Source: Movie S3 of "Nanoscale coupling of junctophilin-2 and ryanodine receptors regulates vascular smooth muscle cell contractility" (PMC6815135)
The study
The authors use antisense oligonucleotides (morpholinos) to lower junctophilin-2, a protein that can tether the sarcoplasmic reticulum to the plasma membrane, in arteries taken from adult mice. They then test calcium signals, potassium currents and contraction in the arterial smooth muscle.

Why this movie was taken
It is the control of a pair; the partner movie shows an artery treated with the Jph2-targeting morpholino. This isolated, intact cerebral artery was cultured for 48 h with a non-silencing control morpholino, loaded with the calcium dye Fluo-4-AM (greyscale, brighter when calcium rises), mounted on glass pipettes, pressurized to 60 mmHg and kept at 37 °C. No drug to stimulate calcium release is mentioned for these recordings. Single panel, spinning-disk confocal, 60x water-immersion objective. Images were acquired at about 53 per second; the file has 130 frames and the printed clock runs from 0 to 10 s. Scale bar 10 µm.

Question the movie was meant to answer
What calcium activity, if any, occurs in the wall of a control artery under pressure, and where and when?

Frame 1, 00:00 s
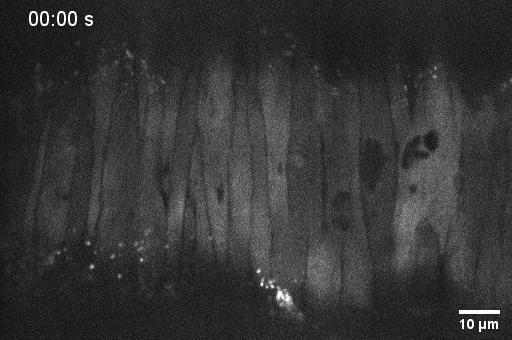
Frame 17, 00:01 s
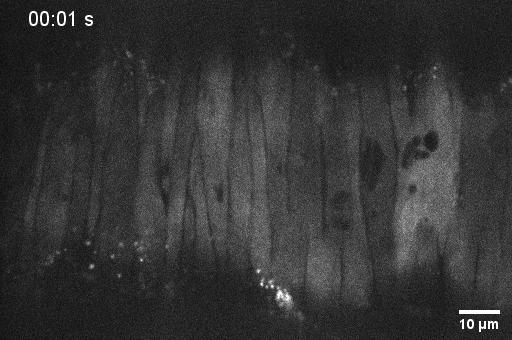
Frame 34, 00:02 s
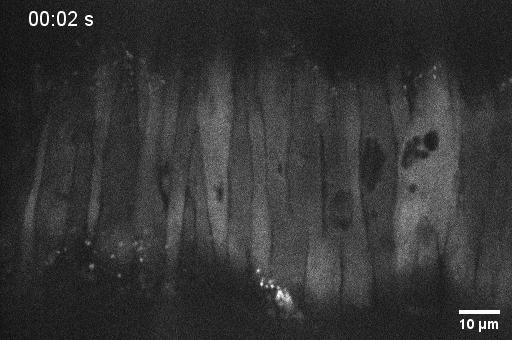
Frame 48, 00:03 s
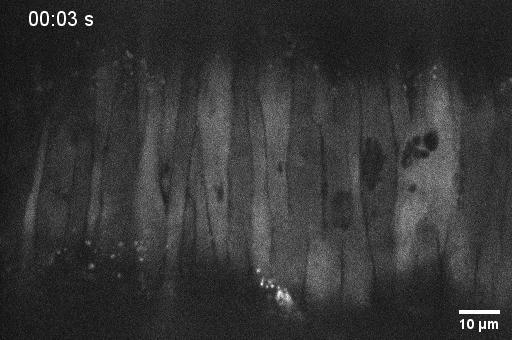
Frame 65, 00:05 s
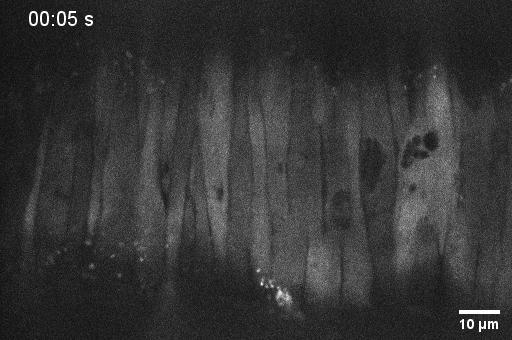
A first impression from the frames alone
Two spark sites in neighbouring cells fire in the same images, twice. Frames: near frame 23 the tip site and the lower site of the narrow cell light up in the same image and fade quickly. Near frame 45 both appear together again. The tip site fired about every 0.7 to 1.4 s and images are under 0.1 s apart, so two joint firings by independent sites would be unusual, though two events prove nothing. A flare at the broad cell's edge comes one image before the first pair, so a third cell may take part. Established: ryanodine-receptor sparks are usually treated as local to one cell, while gap junctions can carry voltage and small molecules between smooth muscle cells. Inference: a shared input, such as a brief depolarization or calcium entry on both sides of the border, may raise release probability in both cells, or one release may trigger the other. The tip also fires without its partner, so any link is loose.

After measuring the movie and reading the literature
Two neighbouring artery cells spark together, twice
In one pressurized mouse brain artery, brief calcium flashes in two neighbouring muscle cells appeared in the same image twice, but five of the busier cell's seven flashes had no partner, so luck remains the likeliest reading and a link between the cells is unproven.

What cannot be tested comes first: the order of the two flashes within 77 ms, many neighbouring pairs at full rate, and blockers. Any cause is therefore untested.

Sparks are brief puffs of calcium from ryanodine receptors, usually treated as private to one muscle cell. The first reader saw two sites in neighbouring cells light up together twice. The pixels bear this out: the lower tip of one cell and a spot in the next, about 12 µm apart, flare in frame 23 (dF/F 0.41 and 0.30) and in frame 45 (0.25 and 0.20), in the same places. Neither movement, focus nor repeated frames explain it.

The link is weaker. Two of seven tip events are shared; at the other five the spot is silent, and the spot also fires alone at frame 103. Both sites lie near the outer edges of their cells, and nothing brightens between them at frame 23, which weighs against calcium crossing the junction. The flare called a third participant is about 34 µm away and absent before frame 45.

Statistics pull both ways. With the tip as seed, no shift of its event train finds as strong a double partner nearby (p 0.008; interval shuffle 0.0025). Total cross-border matches exceed shuffles at two of three thresholds when this pair is included (p 0.008, 0.025). But the pair was chosen after looking: allowing for 11 to 26 possible seeds gives about 0.09 to 0.2, the all-pairs test ranges from 0.01 to 0.63 with threshold and slack, and without the pair no clear excess remains (p 0.06 to 0.18). The knockdown movie has no cross-cell double match; its one double match lies within a single cell, around a nucleus-like hole.

I commit to chance overlap at about 60% and a shared input at about 20%. A review calls the tie between L-type channels and arterial sparks loose, which makes a tight voltage trigger less likely without excluding it.

Fig. 3 of the paper shows this artery; its blue ROI is the tip and its trace, by eye, carries the same events, while the spot is not plotted. Text and supplement do not discuss cross-cell timing. The nearest known work, PMC6169741, shows gap-junction-dependent whole-cell waves under drugs. I found no test of spark coincidence between neighbouring arterial cells; 'not found in print' means only that, not that coupling is shown.

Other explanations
(1) Shared input, such as a brief depolarization or calcium entry in both cells (about 20%). For: same-image onsets; tests in a check. Against: no clear movie-wide excess; silent spot at five tip events; review PMC6930021 calls L-type channel-spark coupling in arterial muscle loose.
(2) One release triggers the other across the border (about 6%). Against: sites near outer edges, 4-5 µm from the border, no brightening between. A fast or weak messenger would be missed.
(3) One signal seen twice through a hidden or overlapping cell or scatter (about 10%). Against: two compact spots, different decay at frame 45, separate firing otherwise. A hidden cell cannot be excluded in a single optical section.
(4) Movement or focus shift (about 2%): displacement within 0.15 px and no sharpness change at the event frames.
(5) File artefact (about 2%): 0 duplicate frames; steady frame differences. A weak 8-pixel block pattern exists, but it would not give two spots with different time courses.

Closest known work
Nearest: PMC6169741 (opened, passages): rat mesenteric artery, gap-junction-dependent intercellular calcium waves under TEA + BayK 8644; in common, calcium events linked between muscle cells; different, drug-driven action potentials and whole-cell waves, not sparks. PMC6815135 (opened): same movie, tip plotted, no cross-cell timing. PMC2638024 (opened, passages): sparks and oscillations in adjacent retinal arteriole myocytes; no spark coincidence test in the passages seen. PMC6930021 (opened, passages): loose channel-spark coupling. PMC3170618 (searched inside): no match for neighbour, adjacent or synchronous. PMC5582259, PMC6883097 (opened, passages): sparks in intact mesenteric artery, no such test in the passages seen. Left as new, if real: joint drug-free sparks at two fixed sites in neighbouring cerebral artery cells. Open titles and abstracts only were searched (9 searches).

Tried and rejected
First all-pairs test: short-range same-frame excess in both movies (control 27 vs 15.8, knockdown 20 vs 10.3). It shrank once duplicate detections were merged, a dark-inclusion cell (control) and a hole region (knockdown) masked, and a border plus lateral offset required. That the rest was one release seen as several peaks is inference; knockdown same-cell pairs also exceeded shuffles. Tile map at z>5 was too strict to detect the spot, so it counts neither way; the more sensitive version found it and goes against chance. In the seed scan a third control seed, (108,246) with (126,266), also reached p 0.008, but it lies among bright vesicles at the vessel edge and its match is weak (z 3.8). The third-cell idea is rejected.

